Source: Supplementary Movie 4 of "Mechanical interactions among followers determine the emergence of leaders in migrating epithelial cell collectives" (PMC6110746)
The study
The authors grow confluent monolayers of MDCK II dog kidney epithelial cells inside a confined area, lift off the confining PDMS block so the sheet can migrate into free space, and study leader cells, which they define as margin cells with a large lamellipodium that move ahead of the others (followers).

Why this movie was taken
It maps the forces that cells exert on their substrate over time in one region of the margin. Cells sit on a soft, fibronectin-coated polyacrylamide gel (about 11 kPa) containing fluorescent beads; traction is calculated from bead displacement. No drug or gene knockdown is mentioned for this movie. Single panel: a transparent traction map over phase contrast. Colour gives traction from yellow (0 Pa) through orange-red to magenta (200 Pa); the arrows are presumably traction vectors, but the text does not explain them. At the start the sheet is on the right and cell-free gel on the left. The printed clock runs from 00:00 to 09:30, read as hours:minutes. No scale bar is visible in the supplied frames.

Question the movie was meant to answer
How is traction distributed across the sheet over time, and does its pattern relate to the behaviour of cells at the margin?

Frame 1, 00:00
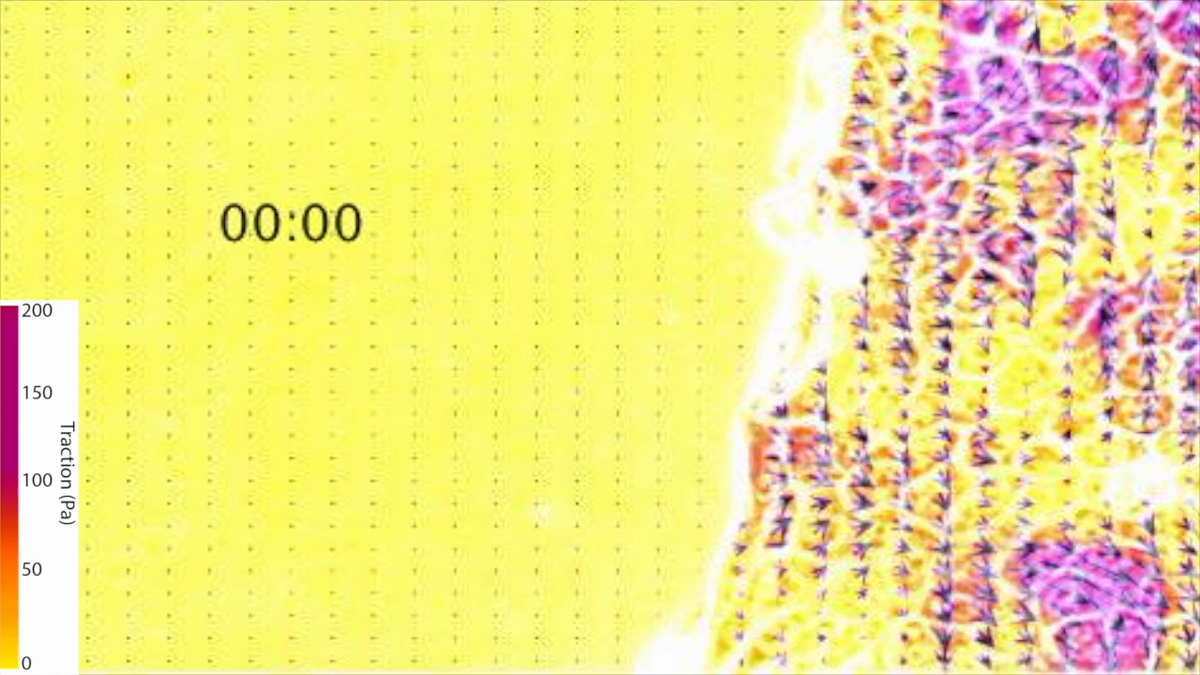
The MDCK cells form a cohesive epithelial sheet: cadherin junctions tie each cell's contractile actomyosin to its neighbours, while integrins grip the fibronectin-coated gel. When a cell contracts or pushes out a lamellipodium, its adhesions drag on the gel, and bead displacement reports that drag as traction. Neighbours can balance part of a cell's pull through their junctions, so low traction does not mean a relaxed cell. With the confining block gone, the margin cells have free substrate to enter. The movie asks whether only these cells generate the pull, or whether forces further back relate to which of them become leaders.

At clock 00:00 the sheet has not visibly begun to spread. Its margin is fairly straight and shows a thick phase halo, suggesting a steep or rounded edge, and no cell has a clear broad lamellipodium. Traction is already uneven. The strongest patches, above about 100 Pa, each span several cells and lie behind the margin, toward the upper and lower parts of the sheet. Most margin cells pull weakly, apart from a small group at the edge below the middle with moderate traction. The cell-free gel is near zero, as expected. The interior patches probably reflect groups of cells with stronger contractility or adhesion inherited from confinement; whether they foreshadow leaders cannot be judged yet.

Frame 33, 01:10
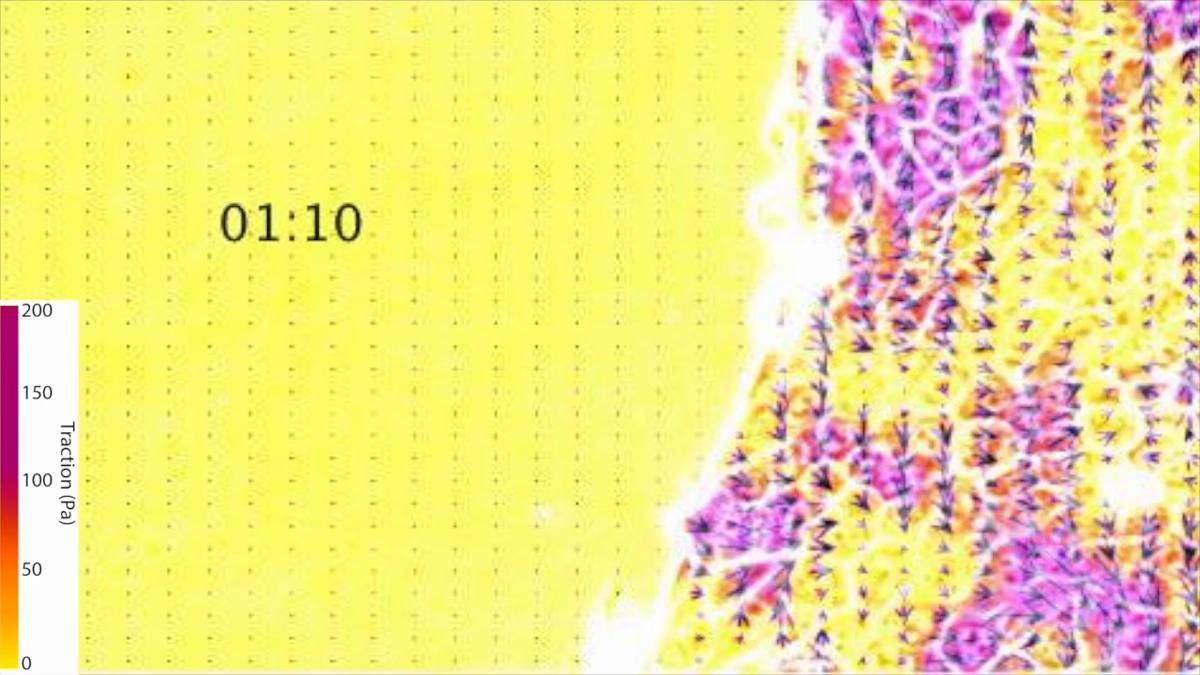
The sheet has begun to move onto the free gel, and it advances unevenly: the lower margin gains more ground than the upper. Margin cells are starting to pull harder, but locally. Strong traction first rises in the small edge group noted earlier, fades, then reappears farther down the margin and by 01:10 covers a few cells behind a slight point in the edge. There, new integrin adhesions probably transmit actomyosin pull to the gel as the cells advance. No broad lamellipodium is clear, so these are only candidate leaders.

Followers also remodel their pull. The upper patch spreads almost to the margin, the lower one persists and extends, while a smaller patch deeper in the sheet fades. Intermittent patches also appear between the lower interior patch and the advancing point. Groups of followers therefore sustain much of the traction, perhaps coordinated through junctional tension. Whether they promote the advance or merely accompany it is not resolved by the map.

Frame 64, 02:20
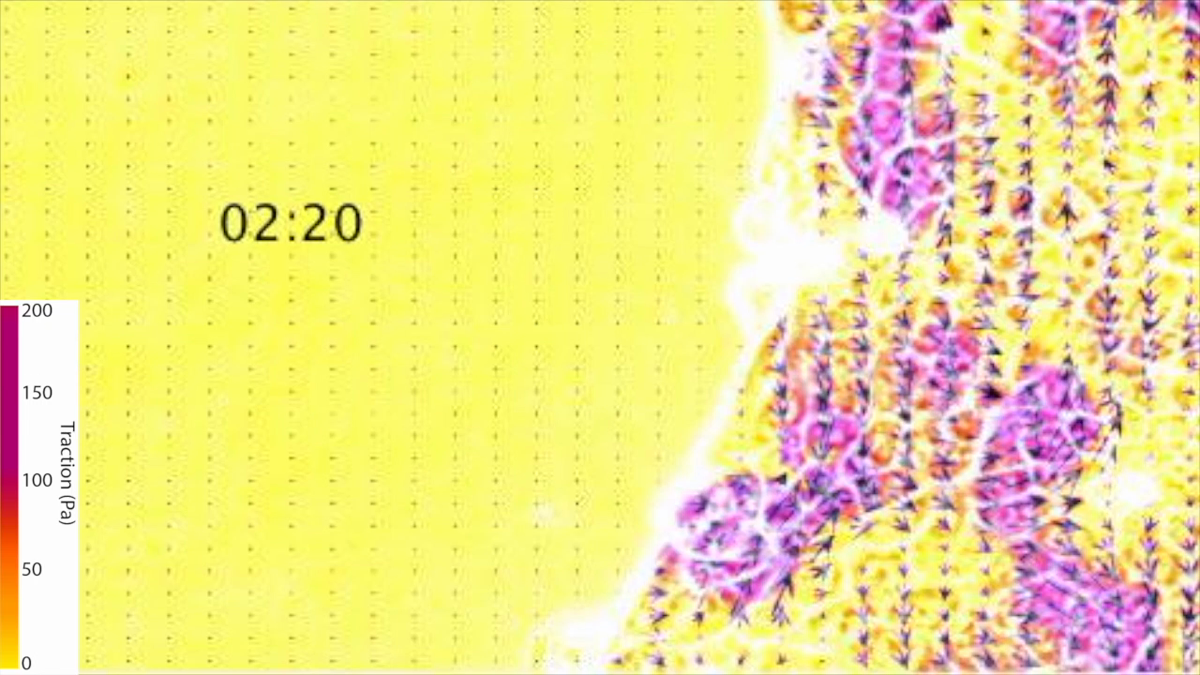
Pull is becoming sustained and organised across several cell rows. The edge group near the slight point, whose traction came and went earlier, now pulls strongly throughout and recruits neighbours. A band of high traction runs obliquely back from it into the followers. Deeper still, another follower group strengthens by 01:30, forms a near-continuous arc with adjacent patches around 01:50–02:00, then partly separates but stays strong. Followers probably raise myosin contractility or reinforce integrin adhesions together, with cadherin junctions coupling neighbours; the map cannot tell these apart.

Strong pull does not yet mean fast advance. The edge beside the high-traction group gains little ground, while the weakly pulling lower margin advances more and the upper margin creeps forward even as its traction patch narrows and withdraws inward. The edge group may be anchoring or tugging on cells behind it rather than leading. Without a clear broad lamellipodium, it remains only a candidate leader.

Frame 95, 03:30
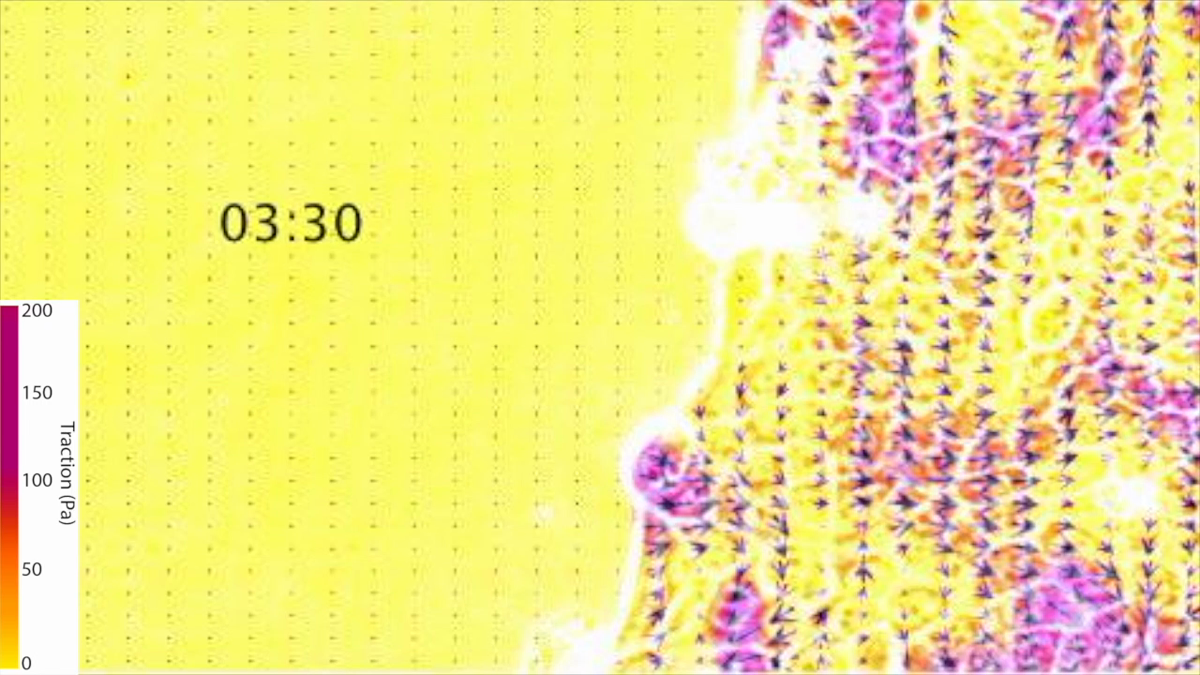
The edge group now advances while its pull weakens and contracts, so the sustained traction described at 02:20 was a phase rather than a stable state. First, though, pull reaches its greatest depth: by 02:40 the oblique band lengthens rearward until it nearly meets the deeper arc, making a chain of pulling cells from the edge far into the followers. By 02:50 this chain parts just behind the edge, and strong pull shrinks to a few edge cells, weakest around 03:10. It strengthens again along the margin by 03:20 and concentrates in the foremost cells, which form a small bulge, by 03:30. The margin there and just above gains ground while the lower margin nearly stalls, which weakens the idea that this group only anchors the sheet. Adhesion turnover could let the cells release and re-grip, but the bulge has a thick halo and no clear broad lamellipodium, so it remains only a candidate leader.

Followers also relax: the chain falls to moderate traction several rows back, and the deeper arc shrinks and retreats inward, while the lower interior patch persists. A new patch arises just behind the lower margin. Contractility or adhesion has probably relaxed locally, though junctions may now balance more of the load.

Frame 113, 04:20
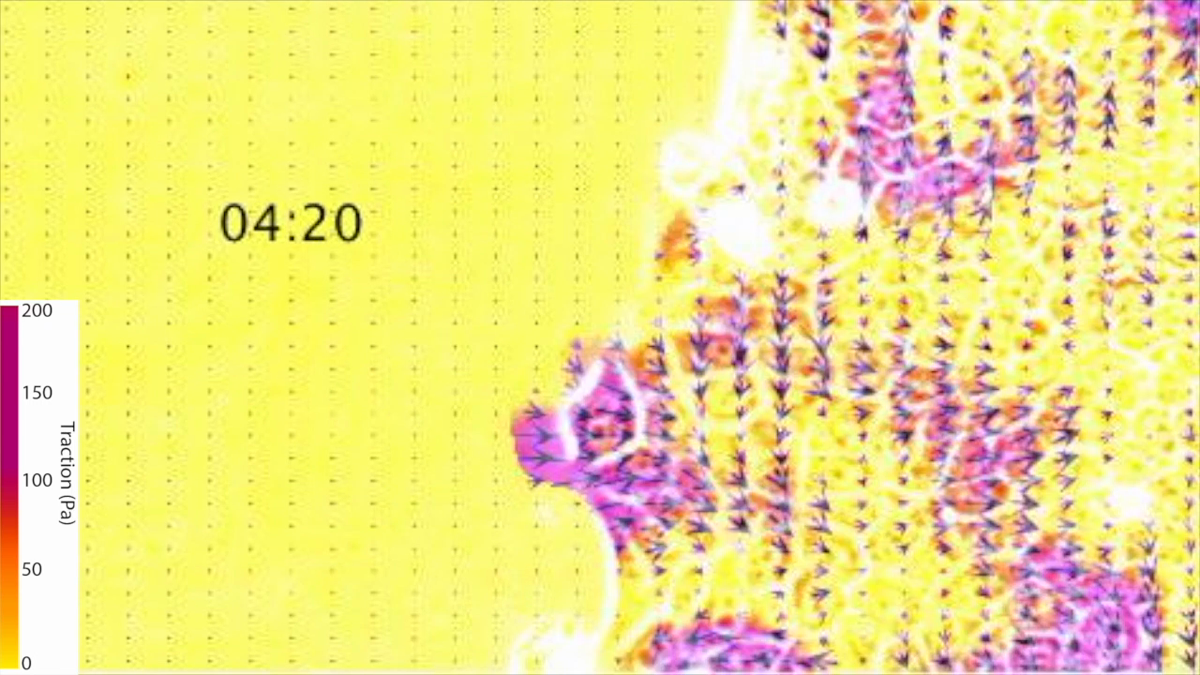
The foremost bulge cell is now becoming a leader by the authors' definition: it pushes a broad, thin lamellipodium onto the free gel, ahead of its bright-edged body. It advances in steps. A first protrusion spreads by 03:40–03:50, the front then nearly pauses while the cell body catches up, and a second extends by 04:20. Actin polymerisation probably drives each extension, while new integrin adhesions carry actomyosin pull to the gel. Traction is strong out to the tip and, if the arrows show traction, points back toward the sheet, as expected of a cell hauling itself forward. That pull was already strong before the lamellipodium appeared.

Neighbours join in. A strongly pulling zone fans out behind the leader, and the margin just above flattens and advances as traction there rises, then eases. The edge below lags, forming a smooth concave arc, perhaps held by an actin cable. Deeper, the lower interior group keeps pulling while the upper patch shrinks, so follower pull persists but does not simply track the leader.

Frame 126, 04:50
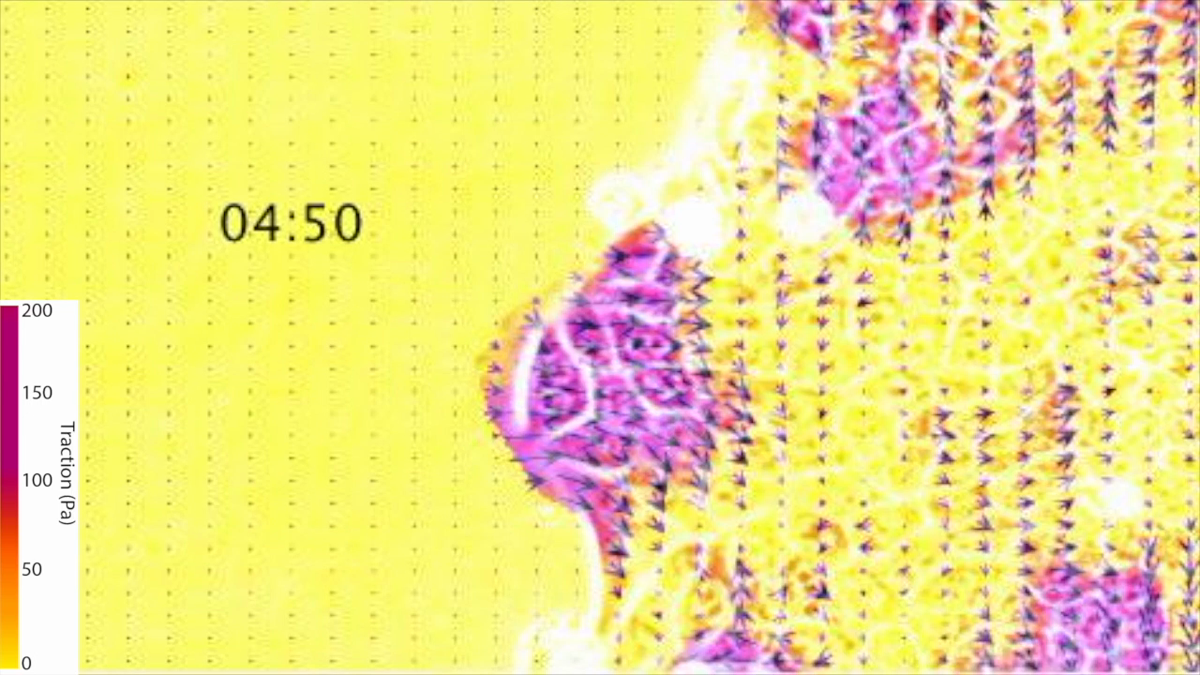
The leader is no longer hauling alone: the pull has become a shared, multicellular effort. Its tip advances by 04:30, holds to 04:40 and moves again by 04:50. Strong pull, at first confined to a narrow tip, spreads across a wide front. The companion stress map of the same cells shows the lamellipodium already broad at 04:20, so this is probably adhesions along the upper front becoming loaded as well as new actin protrusion. Strong traction first runs down the flank at 04:30, spreads into cells directly behind at 04:40, then by 04:50 fills a compact group several cells deep, including the margin just above, which bulges outward. The arrows there mostly point back into the sheet, so, if they show traction, these cells pull in a common direction. That pull must be balanced elsewhere, probably as tension through cadherin junctions, which might also help recruit neighbours.

Traction drops sharply behind this group, and the mid-sheet follower patch fades, so the pull is concentrating near the leader. Yet the upper interior patch regains strength and the deep lower one persists, while the concave edge below moves forward less than half as far as the tip. This recruitment follows the leader's protrusion, so it cannot explain its initial selection.

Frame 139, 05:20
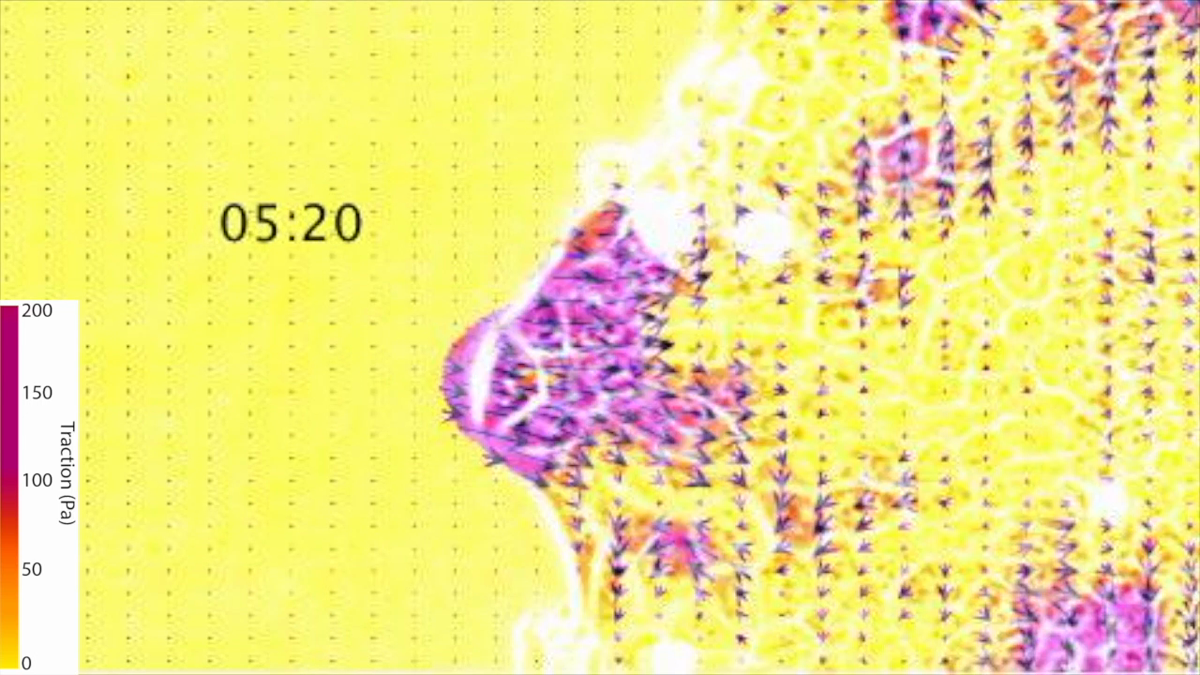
The leader and its neighbours now migrate as one mechanical unit. Until 05:00 the bright-edged body comes up behind a nearly stationary lamellipodium; from then to 05:20 the two advance by nearly equal amounts, so protrusion, grip and contraction are probably better matched. The upper part of its front, weakly pulling at 04:50, pulls strongly by 05:20, as expected if nascent integrin adhesions there mature and engage actomyosin.

The strong-pull group moves forward with the leader. Its rear boundary shifts forward, apart from a moderate tongue behind the leader, so followers probably release or weaken their grip as well as being recruited. Bright rounded cells behind the group also drift toward the margin, and one deeper in the sheet drifts less, suggesting forward motion fades with depth.

The lower flank pulls hard at 05:00, then relaxes, yet the concave edge below advances nearly as far as the leader, so strong local pull is not needed for that edge to move; cable tension or neighbours' pull may help. The upper interior patch shrinks markedly, so its recovery was temporary; the deep lower patch persists. Sustained leader advance therefore does not require all follower patches to stay strong.

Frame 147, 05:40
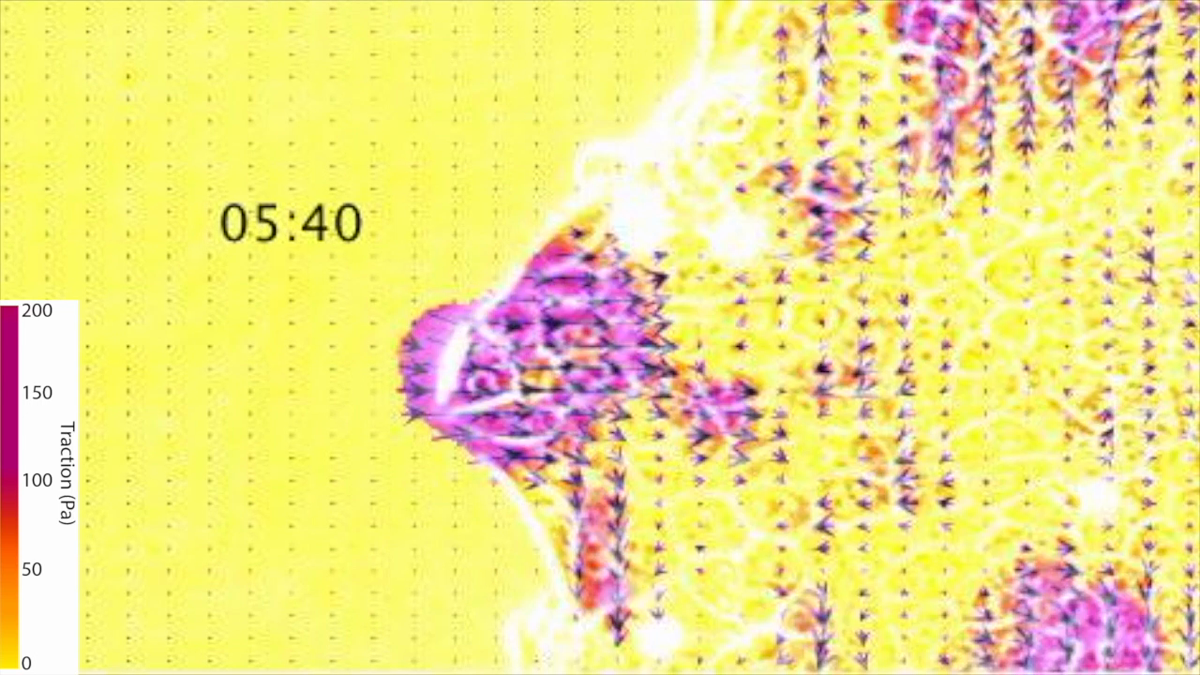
The leader accelerates onto free gel while its supporting pull is redistributed. Its lamellipodium gains more ground from 05:30 to 05:40 than in the preceding step and extends farther ahead of the bright-edged body, so protrusion again slightly outpaces the body, probably through faster actin polymerisation.

Followers in the tongue behind it strengthen together by 05:30, then most relax by 05:40, leaving a small patch nearly cut off from the main group. The main group's upper rear boundary hardly moves, so its strong-pull zone lengthens as the leader advances. Those followers probably unload adhesions or reduce contractility rather than act as a permanent engine.

A follower patch below the leader vanishes as cells along the concave edge pull harder. Arrows there mostly run along the margin, away from the leader; if they show traction, these cells may be hauling themselves toward it, although edge-cable tension could contribute.

Upper interior traction strengthens again, so its decline at 05:20 was another fluctuation; the deep lower patch persists.

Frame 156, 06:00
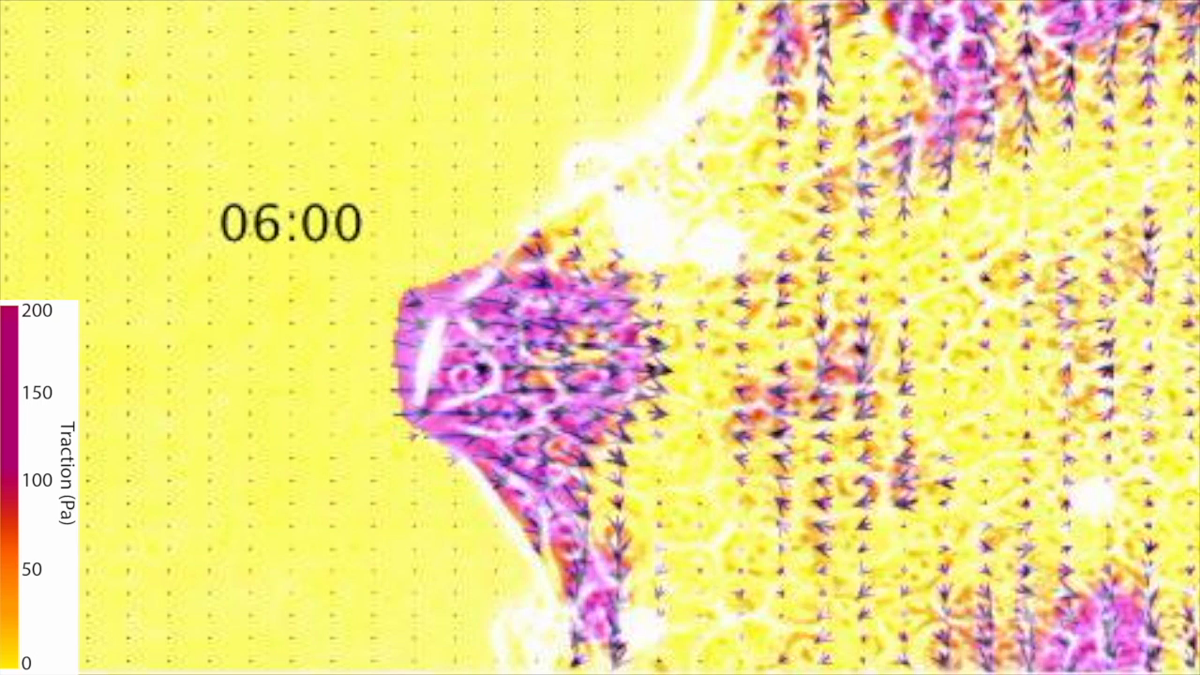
The leader nearly pauses at its tip while its body catches up, so the extend-then-catch-up rhythm returns. From 05:40 to 06:00 its bright-edged body moves forward much more than the tip, narrowing the lamellipodium in front. The upper shoulder advances and the front becomes broad and blunt, so actin-driven protrusion probably continues sideways. Its pull stays strong: high traction does not guarantee tip advance, and contraction may be drawing the body up over established adhesions.

Support shifts to cells along the edge. The nearly detached follower patch disappears by 05:50, leaving only moderate pull farther back, while traction below the leader strengthens, joining the main group to the lower margin by 06:00. That concave edge keeps moving and outpaces the stalled tip, almost matching the body; its arrows fan obliquely back into the sheet and away from the leader, consistent with cells hauling themselves forward, perhaps with cable tension.

The deep lower patch weakens and contracts by 06:00, whereas upper interior pull spreads toward the margin, so follower groups still fluctuate separately.

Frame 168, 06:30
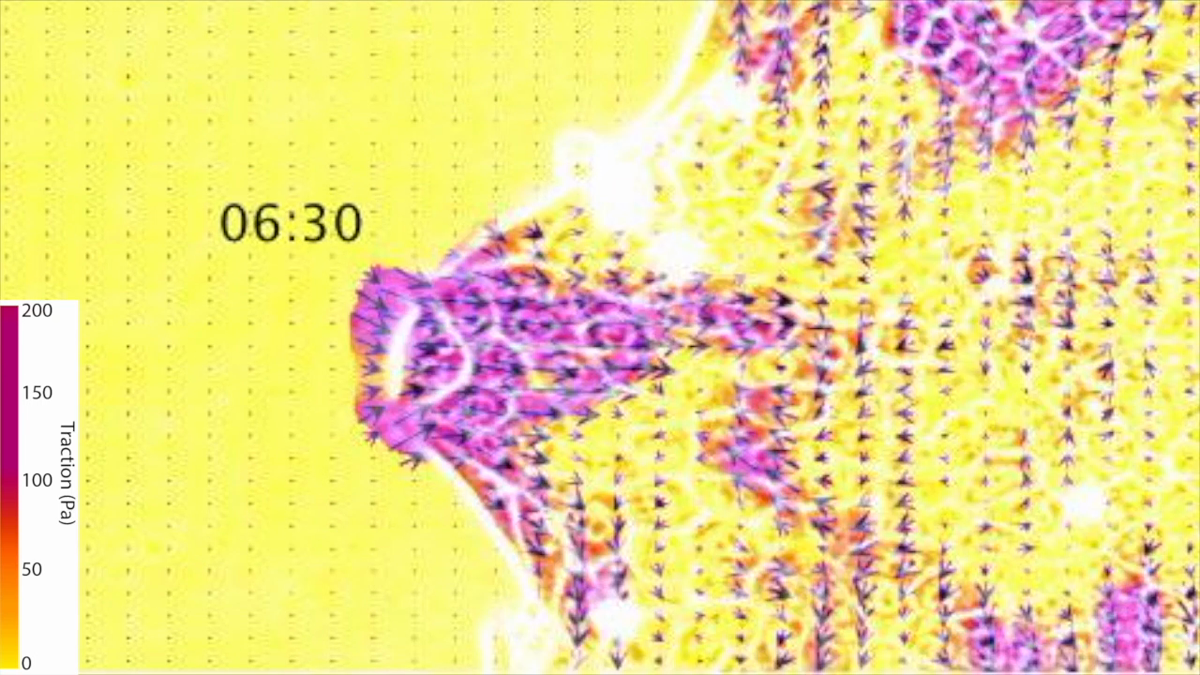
The leader advances in two protrusion bursts while its support reorganises from the flank into a column behind it. Its tip extends by 06:10, leaving a rim that is only moderately loaded in places, holds still to 06:20 as the bright-edged body comes up, then surges farther by 06:30, when its lamellipodium flares into a fan wider than the neck of cells behind. Actin polymerisation probably extends the whole front, including its corners; strong traction across much of the fan suggests the new adhesions engage quickly.

Lower-flank cells pull hard through 06:20, then weaken sharply by 06:30 as the leader surges. They may be releasing adhesions or passing load through junctions or an edge cable, so the flank support described at 06:00 was temporary.

Followers pull more in the same interval: an oblique patch forms behind the leader by 06:10, during the first burst, and persists through the second, while a narrow strand extends back from the main group only by 06:30. Strand arrows point rearward, like the leader's. The patch precedes the larger surge but not the first extension, so its timing permits follower assistance without proving it. Upper interior pull stays strong, while the deep lower patch splits.

